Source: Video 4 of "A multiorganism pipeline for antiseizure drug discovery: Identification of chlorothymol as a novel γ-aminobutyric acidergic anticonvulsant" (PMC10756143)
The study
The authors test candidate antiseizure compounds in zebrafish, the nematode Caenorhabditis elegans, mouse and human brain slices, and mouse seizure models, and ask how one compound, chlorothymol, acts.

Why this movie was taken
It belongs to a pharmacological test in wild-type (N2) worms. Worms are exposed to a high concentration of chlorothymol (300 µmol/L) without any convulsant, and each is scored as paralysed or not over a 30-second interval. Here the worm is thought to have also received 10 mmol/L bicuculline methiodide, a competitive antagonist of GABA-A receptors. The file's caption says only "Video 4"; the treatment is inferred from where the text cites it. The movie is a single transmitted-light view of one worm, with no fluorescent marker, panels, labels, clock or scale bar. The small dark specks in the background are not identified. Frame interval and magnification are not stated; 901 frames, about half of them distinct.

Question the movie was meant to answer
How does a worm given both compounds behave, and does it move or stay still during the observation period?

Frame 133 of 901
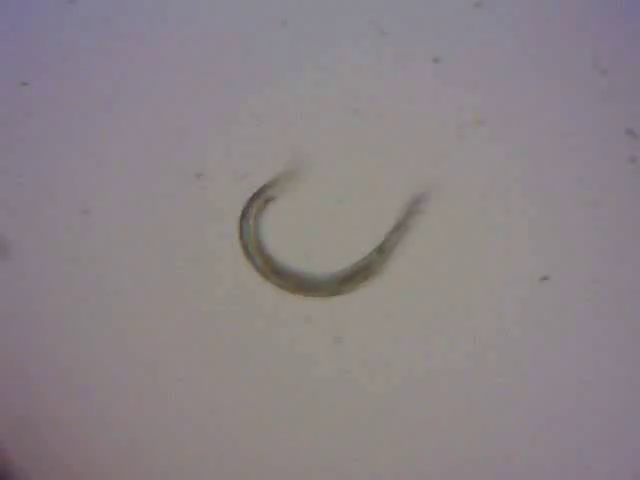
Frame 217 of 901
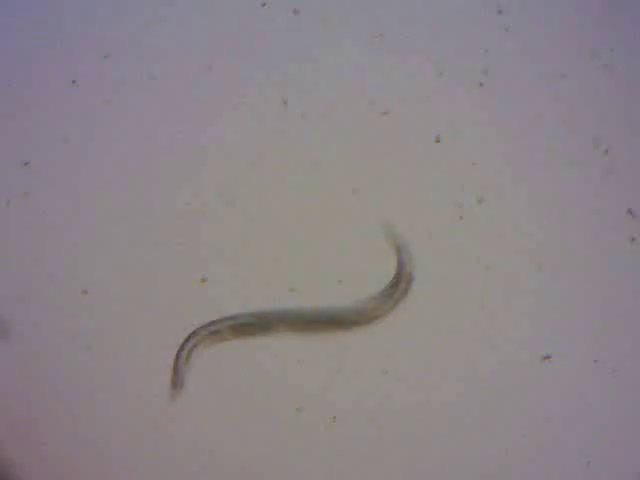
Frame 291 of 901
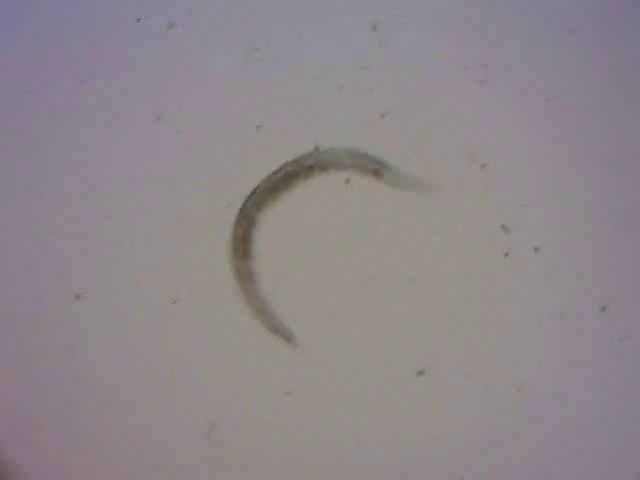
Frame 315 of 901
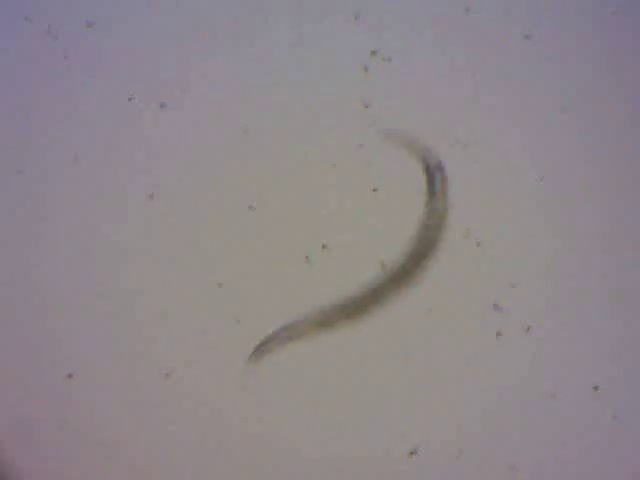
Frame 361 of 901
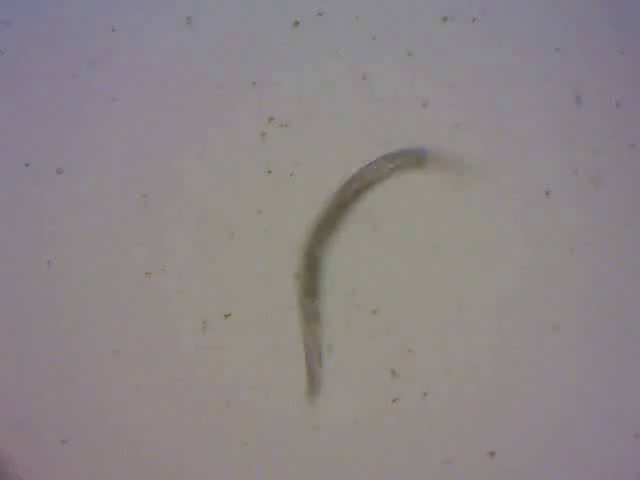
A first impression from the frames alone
During turning bouts only one half of the swim cycle lengthens; the opposite half-stroke keeps its normal duration. In both bouts the cycle roughly doubles because bends to one side last about 22-32 frames, while the intervening opposite bends stay at about 10-12, close to a normal half-stroke (measured in the notes). A drug effect on overall excitability, or fatigue, should stretch both halves. The selective change suggests that the two sides can be timed separately and that turning extends one phase of an otherwise intact oscillator (inference). In the worm, dorsal and ventral muscle have separate motor neurons, so one-sided prolongation is possible (established). A GABA-A antagonist acting unevenly on dorsal and ventral muscle is a competing explanation.

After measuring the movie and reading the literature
Deep turns mostly stretch one swim half-stroke
In one drug-treated worm, all seven deep bends made during two turning bouts lasted about two to three times longer than its usual bends to that side, while the bends back to the other side changed much less, although near the head they too were slower than average.

What cannot be tested comes first. This is one worm, its dorsal and ventral sides are not identified, and none of the paper's three other movies contains a swimming worm. Neither a drug effect nor a nervous-system mechanism can be decided here.

What is seen: the worm swims with a wave running along the body at about 20 file frames per cycle, interrupted by two bouts of deep turns (frames ~118-226 and ~569-715). In 7 of 7 turning cycles, at three body regions and three segmentation thresholds, the deep half-stroke outlasts the opposite one and is longer than every stroke to that side outside the bouts. At mid-body the deep strokes last 18-32 frames and the opposite ones 9.5-13. All seven go to the same anatomical side.

'The opposite stroke keeps its normal duration' is too strong. Near the head it exceeds the non-bout mean in 7 of 7 cycles, by 35% on average; at mid-body in 5 of 7, by 11%; near the tail in 2 of 7. Measured against the local midline of the biased rhythm rather than against a straight body, opposite strokes lengthen in all regions. Part of the asymmetry is geometry: a bend twice as deep at ordinary speed takes longer, and an offset moves the zero crossings. A remainder survives, since the deep-side share exceeds that of an equally slowed, offset sinusoid in 7, 7 and 6 of 7 cycles. Between frames 450 and 568 both sides slow together, so symmetrical slowing would have been detected.

The interpretation is half supported. One stretched phase on a continuing wave fits. Independent timing of the two sides is not needed: in a toy version of the published threshold-switch oscillator, raising one switch point stretches that half alone. The toy overshoots and misses the anterior return-stroke slowing, so it is a consistency argument only.

The nearest known result is Donnelly 2013 (PMC3614513), where curvature bands 'widen and brighten' during deep turns imposed through one-sided GABA control. Coiled turns on agar are described as a body wave plus a one-sided pulse (PMC5030097). A 2009 study of turning in swimming worms could not be read. The source paper plots only paralysis and convulsions.

What is left as new is small: per-side, per-region durations in one worm. A steady head-to-tail decline in return-stroke slowing appears in only 4 of 7 cycles and is not claimed. Ordinary deep turning is the simplest reading.

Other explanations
1. Measurement geometry (zero-line offset, larger amplitude, both halves slowed): explains part. As sole explanation 10%: the deep share exceeds the biased-sinusoid prediction in 7, 7 and 6 of 7 cycles, and dwell is longer. For it: local-midline durations lengthen on both sides.
2. Bicuculline or chlorothymol acting unevenly on the two sides: 15% as trigger; as a factor in turn depth or frequency, cannot tell. For: removing GABA input to one side biases bending to that side (PMC3614513). Against: the bias comes and goes between long symmetric stretches, and unc-25 worms lacking GABA show no directional bias.
3. General slowing or fatigue: 3%. Slowing recovers after both bouts; the two-sided slowing at 450-568 looks different.
4. Escape-type turn after a reversal: 2%. Wave direction never reverses.
5. Tracking or splice artefact: <2%. Same at three thresholds and visible by eye.
Rough, not exclusive.

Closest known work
Nearest: PMC3614513 (Donnelly 2013; opened by keyword). Its optogenetics legend says coloured curvature bands 'widen and brighten during deep turns' when dorsal GABA motor neurons are driven or silenced. Same: one-sided deepening and prolongation of bends in turns. Differs: light-imposed; no half-stroke durations for the two sides in the passages read.
PMC5030097 (Broekmans 2016; opened by keyword): turns as an ongoing body wave plus a one-sided head-curvature pulse travelling to the tail. Differs: crawling on agar; no per-side durations in the passages read.
PMC8560089 (Ji 2021; opened in part): threshold-switch head oscillator and one-sided muscle inhibition. Differs: turns not treated in the passages read.
PMC7986531 (Deng 2021; opened by keyword): GABA loss lowers swimming and crawling frequency; its models exclude direction change.
PMC10939432 (opened by keyword): swimming postures; no turn timing found.
Srivastava, Clark & Samuel 2009 (turning in swimming worms) appears in PMC5030097's references; not found in search, unread, and may contain this.
Left as new: only the per-side, per-region stroke durations in a spontaneously turning swimmer, from one worm.

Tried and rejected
First segmentation caught the dark image corner in frames 133-167; fixed by masking. Tested zero-line offset, equal slowing with bias, and amplitude at constant speed as full explanations: each explains part. Two-sided slowing was found outside the turning bouts at 450-568. Net displacement could not confirm the head end. In the toy model, raising threshold and drive together shortened the return stroke (x0.75-0.86), unlike the data; doubling one side's drive alone gave a tiny bend on that side (x0.05), also unlike the data. A steady head-to-tail gradient was dropped: 4 of 7 cycles. Nine literature searches gave no paper reporting per-side swim-stroke durations during turns.

